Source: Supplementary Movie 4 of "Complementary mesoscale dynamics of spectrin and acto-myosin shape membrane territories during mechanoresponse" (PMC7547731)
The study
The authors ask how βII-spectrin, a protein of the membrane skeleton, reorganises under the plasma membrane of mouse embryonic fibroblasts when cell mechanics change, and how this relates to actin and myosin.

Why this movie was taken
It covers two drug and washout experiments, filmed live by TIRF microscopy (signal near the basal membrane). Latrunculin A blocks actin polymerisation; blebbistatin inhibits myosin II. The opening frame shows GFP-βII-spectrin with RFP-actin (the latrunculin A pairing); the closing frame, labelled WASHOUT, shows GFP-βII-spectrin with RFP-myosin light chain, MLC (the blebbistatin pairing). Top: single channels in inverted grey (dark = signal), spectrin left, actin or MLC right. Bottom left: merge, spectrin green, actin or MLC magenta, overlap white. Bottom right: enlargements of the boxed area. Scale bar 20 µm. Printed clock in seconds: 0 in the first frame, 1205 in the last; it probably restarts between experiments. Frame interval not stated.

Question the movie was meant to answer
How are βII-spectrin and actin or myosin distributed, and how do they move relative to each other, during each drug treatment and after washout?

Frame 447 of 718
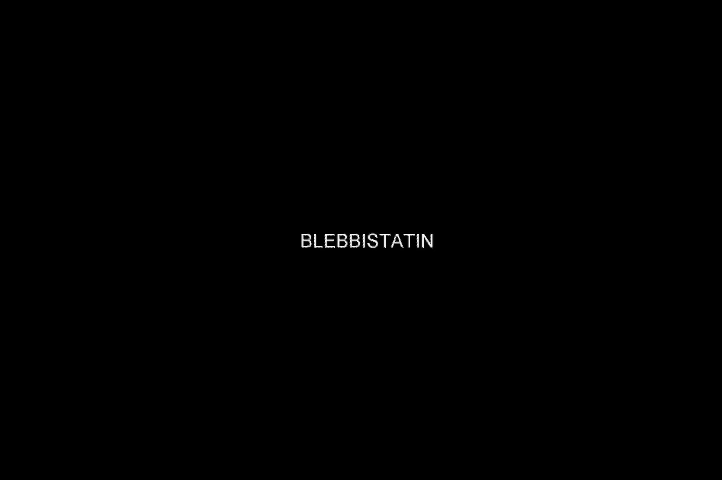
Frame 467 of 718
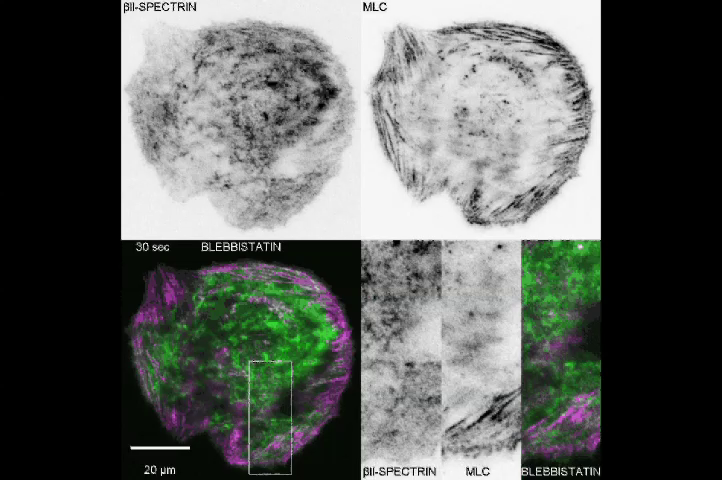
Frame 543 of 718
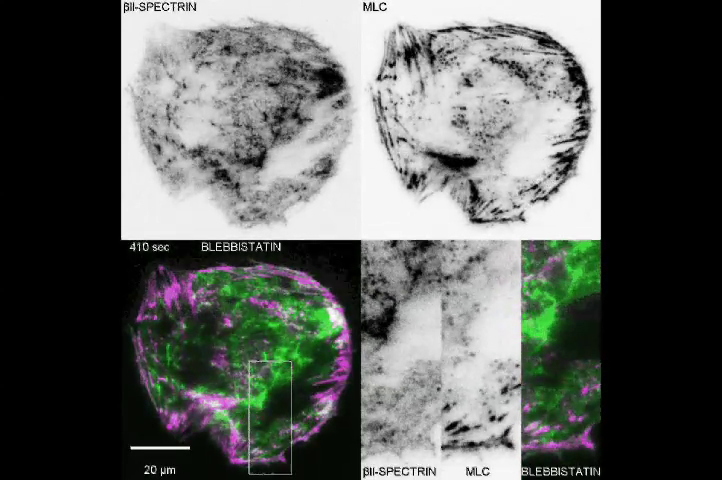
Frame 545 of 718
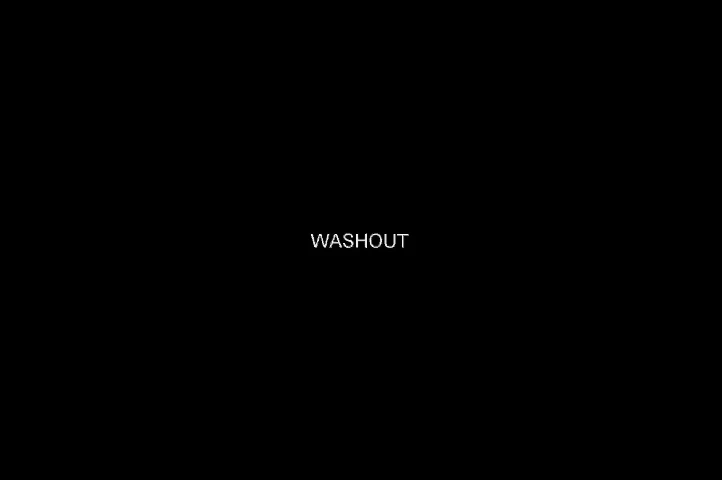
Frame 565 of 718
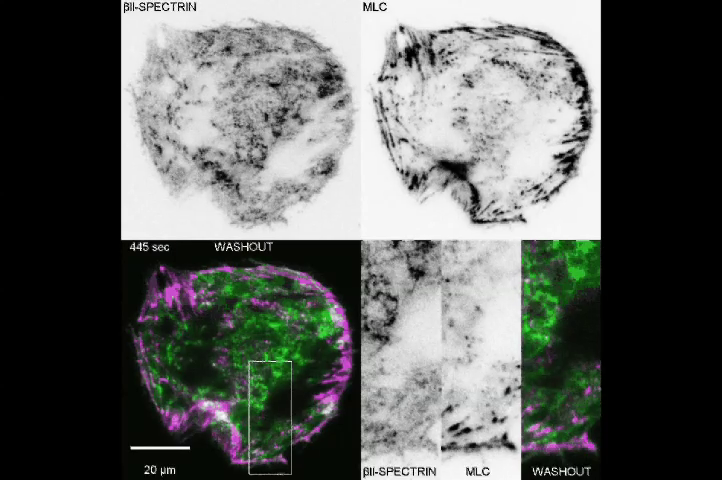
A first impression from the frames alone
Delayed condensation of myosin and cortex during myosin inhibition. Seen: the layout changes little up to about 110 s of the clock. From about 200 to 410 s, MLC in the central gap fades, marginal and notch MLC becomes much denser, lower bundles become short thick rods, and spectrin packs into ridges. Established: blebbistatin lowers myosin force without directly blocking filament assembly, and blue light can inactivate it. Inference: inhibited myosin may redistribute from a diffuse or thinly bundled pool into stable clusters, slack bundles may coalesce passively, or contraction may have returned through photoinactivation. The delay could reflect accumulated light dose.

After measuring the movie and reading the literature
Myosin and spectrin clump late during myosin inhibition
In the one fibroblast filmed with labelled myosin, myosin and the membrane skeleton began to break up and clump locally about three minutes into the segment labelled with the myosin inhibitor blebbistatin, and the movement died away after washout; whether stored tension was let go or remaining myosin was pulling was not tested.

What cannot be decided comes first: the movie has one cell with labelled myosin light chain (MLC), no vehicle control, no force measurement and no change of light dose, so the cause of the condensation is untested.

The condensation itself is real in that cell (1 of 1). MLC unevenness is flat until about 150 s and then climbs, with a break at 200 s; spectrin breaks at 150 s. Constant background and low saturation rule out contrast scaling. It is widespread but patchy: MLC contrast rises in 35 of 53 tiles, with a clear break in 24; 10 tiles gain MLC share and 19 lose it, and spectrin follows MLC (r = 0.77). The notch gains most (MLC 47 to 107, spectrin 40 to 84), and lower bundles become rods and dots. One part of the description fails: MLC does not shift to the whole margin during drug, since the outer 5 µm holds 0.297 of it at 110 s and 0.290 at 410 s.

Texture motion grows about three-fold through the drug segment, peaks just after washout and then falls about four-fold, also with noise added. Where tiles move they go outward: 7 of 53 against 0 inward late in drug, 10 against 1 early in washout. The notch band then relaxes exponentially, tau 92 s. I read this as slow, uneven loss of tension, pieces recoiling onto local anchors, at about 0.45. Against it, the band speeds up from 1.5 to 3.2 µm/min across the washout card, which renewed pull could give; MLC motion does not recover later although spectrin motion does from 820 s; and recoil cannot be told from residual active myosin (0.25). Light inactivation (0.13) is disfavoured, not refuted, because motion falls under continued imaging after a medium change, and the Movie 1 blebbistatin cell shows no collapse at a five-fold higher dose. Vertical settling into the TIRF field may add to the hazy notch signal.

The paper states in general that spectrin redistributes on stress-fibre dissociation and shows washout nodes (Fig. 4f), stalled blebbistatin spreading (Fig. 2) and spectrin ROIs (Supplementary Fig. 4), but not MLC condensation during drug. The nearest work, PMC3396643, already reports peripheral myosin and stress-fibre loss under blebbistatin. What is left as new is the filmed delay, the joint clumping with spectrin and its quietening, in one cell: a new case of a known kind. Its practical message is that some condensation seen at washout began earlier.

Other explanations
1. Residual active myosin pulling unevenly during partial inhibition, about 0.25. For: motion rises before it falls; a blebbistatin derivative has non-monotonic dose effects on NMII exchange (PMC7415145). Against: nothing that separates it from passive recoil.
2. Renewed contraction by blue-light inactivation, about 0.13. Needed test: vary the 488 nm dose; cannot be run. For: 488 nm is used; blebbistatin degrades below 500 nm (PMC4886532); motion and band speed peak at 410-520 s. Against: imaging continues at the same printed interval while MLC motion falls about four-fold after 520 s (but the medium was changed, so this is not a clean test); the Movie 1 blebbistatin cell, filmed every 5 s to 455 s, shows no collapse (area 17.3k to 18.4k px, actin Gini 0.167 to 0.182), though at 50 µM, with actin rather than MLC, and n = 1.
3. Focus drift, cortex settling into the TIRF field or display scaling as the main cause, about 0.10. For: diffuse central MLC rises 65 to 91 by 350 s; both channels rise together by tile (r = 0.77); hazy notch band; focus step at washout. Against: constant background, ratio measures, lateral motion, fragmentation in sharp regions.
4. Medium exchange, osmotic or phototoxic response, about 0.07. Needed test: vehicle control; none in the movies opened.

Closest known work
Nearest: PMC3396643 (opened by passages), REF52 fibroblasts, 75-100 µM blebbistatin. Same: stress-fibre disassembly; GFP-MRLC enriched at the periphery and a dim cell body at the start of washout; puncta in recovery. Differs: drug entry not filmed (cells kept dark), NMII filaments largely lost and MRLC leaves the periphery within 2-3 min of washout, whereas dense structures persist here over 10 min; no spectrin. New here, in one cell: the filmed delay, local co-condensation with spectrin, and quietening after washout.
PMC7415145 (opened): GFP-MLC in HeLa, redistribution and slowed exchange with photostable derivatives; FRAP and end points, no collapse, no spectrin.
PMC4886532 (opened by passages): blue-light degradation and phototoxicity; bears on rival 2.
PMC4559901 (abstract opening only) and PMC11231315 (abstract opening only): leads, not read.

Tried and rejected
Display contrast as cause: rejected. Duplicate frames: none in the blebbistatin section. One bright band driving the statistics: rejected by masking and by tiles. Higher image contrast faking the quiet phase: rejected by adding noise. My earlier idea of a general shift of MLC to the margin during drug: rejected, rim share flat. Optical-flow divergence: near zero and noisy, gives no support for net convergence. First 'notch' ROI missed the dark band; 'notchband' used. Right spectrin ridge track (66.8 to 58.3 µm, 130-290 s) may jump peaks; speed not claimed. Two scripts failed part-way and were rerun. Nine literature searches found no filmed MLC condensation during blebbistatin entry; this does not establish absence.

